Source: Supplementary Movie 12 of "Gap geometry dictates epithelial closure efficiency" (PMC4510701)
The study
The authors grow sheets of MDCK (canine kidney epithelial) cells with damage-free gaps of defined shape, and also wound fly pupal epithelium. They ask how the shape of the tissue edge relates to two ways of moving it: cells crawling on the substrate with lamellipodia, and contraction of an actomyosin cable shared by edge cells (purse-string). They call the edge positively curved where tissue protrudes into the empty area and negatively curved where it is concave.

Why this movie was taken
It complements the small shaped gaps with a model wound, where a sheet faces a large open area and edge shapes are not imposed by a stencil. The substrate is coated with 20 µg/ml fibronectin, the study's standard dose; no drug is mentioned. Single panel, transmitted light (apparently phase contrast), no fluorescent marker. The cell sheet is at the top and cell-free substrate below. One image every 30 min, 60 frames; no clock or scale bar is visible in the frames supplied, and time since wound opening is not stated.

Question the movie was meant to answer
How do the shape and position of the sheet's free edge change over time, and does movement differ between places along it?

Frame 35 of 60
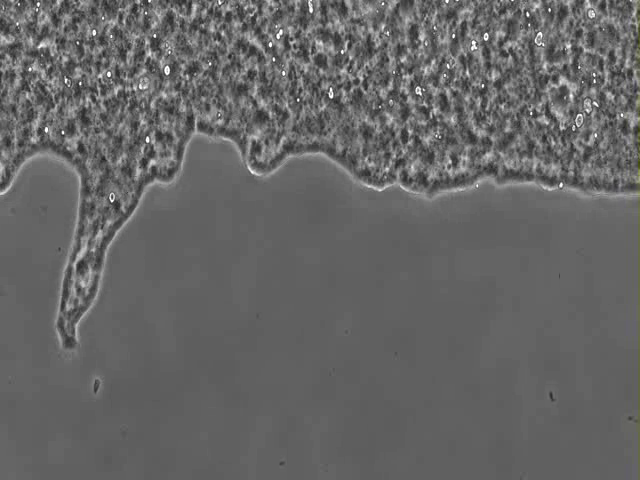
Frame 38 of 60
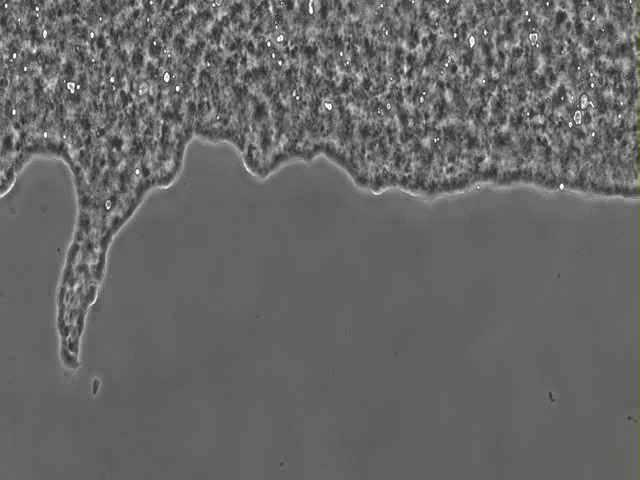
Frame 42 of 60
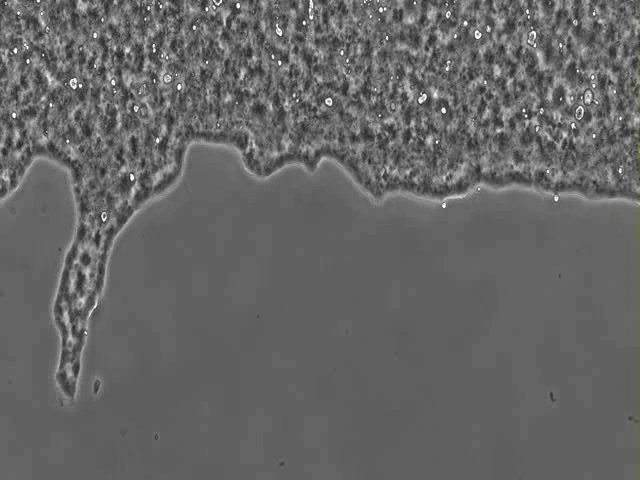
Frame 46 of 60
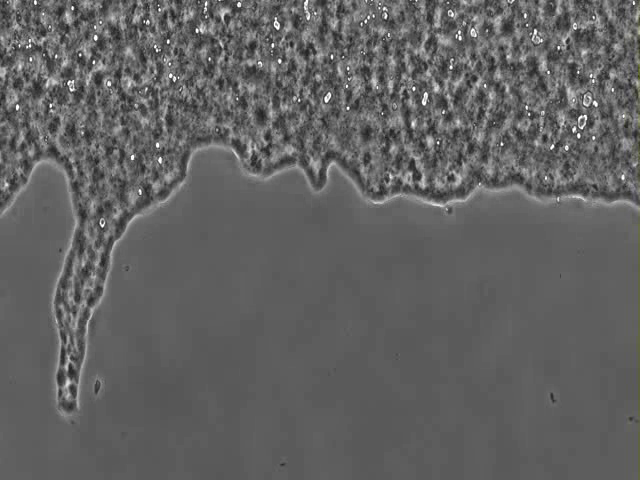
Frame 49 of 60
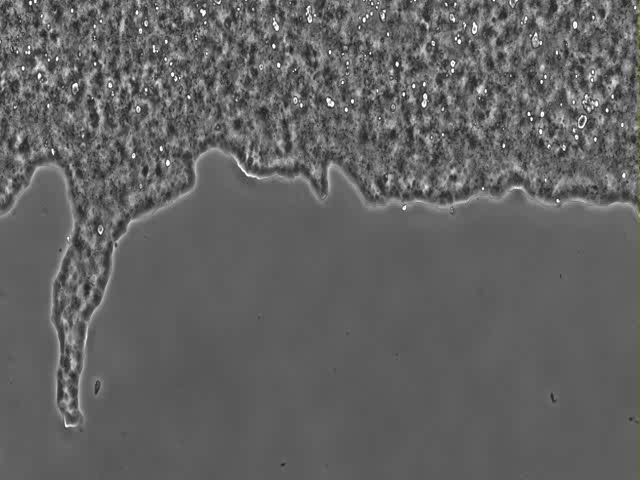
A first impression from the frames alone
The late right-hand finger starts where a bright body had sat on the edge for about 10 h. Seen: from about frame 34 a bright rounded body lies on the free edge at nearly the same place along the margin and is carried forward with it. A bright local rim flares beside it in frames 53-54. In frames 55-56 a finger erupts at this spot with the body on its tip, and by frame 60 the body lies just ahead of the tip. The notes call it a passenger and did not link the finger to its long earlier residence. Inference: a dying, extruding or poorly attached border cell, or adherent debris, could locally break the edge cable or junctions and let a neighbour become leader. Against this, at least two other edge bodies further left on the same margin persist for hours without a finger, one of them at the tip of a small tooth. Coincidence is therefore possible, and so is passive trapping of debris at a point already due to protrude.

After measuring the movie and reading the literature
Late finger carries debris; trigger role unproven
A small bright particle sat for about ten hours on the cell sheet's edge where one late finger then grew. Only 1 of the 4 long-lived edge particles was followed by a finger, and two other outgrowths started without one, so whether it helped is untested and it is probably a passenger.

A causal role cannot be tested here: there is one finger, one movie, and no death, actin or myosin marker. The counts available do not favour one. Of four long-lived bright bodies on the edge, one was followed by a finger; of three protrusion births that could be scored, one had a body.

The observation itself is real. The body is absent in frame 33, present at x=562 in frame 34, and a bright spot can be followed there to frame 60. Stationary particles move no more than 2 pixels. In frames 42-43 it shrinks abruptly from about 12 to 4 bright pixels and shifts, so continuity is probable, not proven. The finger starts in frames 54-55 and advances 44 pixels in seven frames, against 10 on the neighbouring margin. The body lies over the tip, slips to its flank and ends ahead of it, distinct from the dark tip cell.

Most measurements fit a passenger. Over frames 34-53 the edge at the body is no more protruding than at shifted positions. The body near x=478 rode the edge for about 28 frames and was overtaken; those near 441 and 407 produced no finger, though the last is cut off by the movie's end. The early spike and middle tooth began without a detected body. Bright spots on the sheet roughly double late in the movie, and near-edge spots cover about 5-13% of the margin before eruption, so one match is unsurprising. A neighbouring bulge was already advancing, leaving the body on its shoulder.

Some results go the other way. The finger is centred on the body within about 3 pixels. Two of the three fingerless bodies sat at small cusps, and a grey particle sits at another small point near x=492. The edge at the body was slightly faster than its neighbours in frames 44-53 (13 against 10 and 7 pixels). The left main finger is unusable as a control. No follower-cell precursor was found.

The source paper explains fingers by crawling at convex edges against the cable. Its model-wound figures, Suppl. Figs 2, 3 and 6, do not show this finger or discuss edge bodies. PMC6110746 offers selection by followers. Other movies opened are small gaps and cannot test the link. What is left as new is only the idea of a debris-seeded finger, at about 10%.

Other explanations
A. Local break: a dying, extruding or poorly attached border cell weakens the edge cable and frees a neighbour. About 12%. For: appears within one frame, slightly inside the rim; finger axis on the body; bright rim beside it in f53-54; other bodies at small cusps. Against: 3 of 4 bodies without a finger; 2 of 3 scored births without a body; no visible effect for most of 20 frames. Whether the body was extruded or settled from the medium is unresolved; cause untested.

B. Debris collects at points already due to protrude. Part of the 75%. For: x~441 was convex long before its body arrived at f40. Against in this case: the edge at x~562 was flat when the body arrived at f34.

C. The body is itself the leader cell. About 3%. Against: a few pixels wide, distinct from the dark tip cell in f57-58, ahead of the tip in f60.

D. Artefact, or two different bodies across f42-43 so that the long residence is illusory. About 10%, nearly all of it the identity question; drift is excluded.

E. Followers select the leader (PMC6110746). Compatible with the main explanation, not a competitor for the percentage. Velocimetry showed no precursor, but it was coarse and there are no force data.

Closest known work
Nearest opened: PMC4510701 (source). Same movie and kind of event: fingers arise where positive curvature favours crawling against cable tension, and cable ablation frees a protrusion. Edge bodies are not discussed in the passages read.
PMC6110746 (opened, passages): MDCK leaders emerge in front of zones of raised traction and stress 2-6 cell layers behind, including a second set of leaders. Same class of event; no debris or dying cell in the passages read.
PMC9091983 (opened, passages; commentary by the study's authors): damage-induced p53/p21 specifies leaders. There the stressed cell itself leads, not a neighbour of a dead one.
PMC12527913 (opened, passages): lamellipodia at convex and purse-string at concave MDCK edges.
PMC7810754 (abstract only): neighbours of an apoptotic cell extend lamellipodia during extrusion inside a sheet.
Left as new: only the unproven idea that a body lingering on a free edge seeds a finger, resting on 1 of 4 bodies. Seven searches found no paper reporting it.

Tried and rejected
First segmentation script failed at an array border, fixed in a check. A generic blob linker recovered the target (x=562, f34-59) but also linked rim flares, so other bodies were tracked from hand seeds and checked by eye; the tracks at x~441 after f50 and x~407 may jump to flares. The near-edge spot list excludes x<140 and includes rim fragments, so 5-13% coverage is approximate. Velocimetry used integer-pixel shifts; it did detect the finger itself (3.4 px/frame at x=570 after f54) but no precursor. A first drift check used the wrong pixels and was replaced.
Corrected from the first version: the left main finger is no longer counted as body-free, because the detector did not cover it and a bright patch lies in its early bulge; the grey particle at the x~492 point and the slightly faster edge at the body in f44-53 are now reported; the probability that two objects were joined is raised.

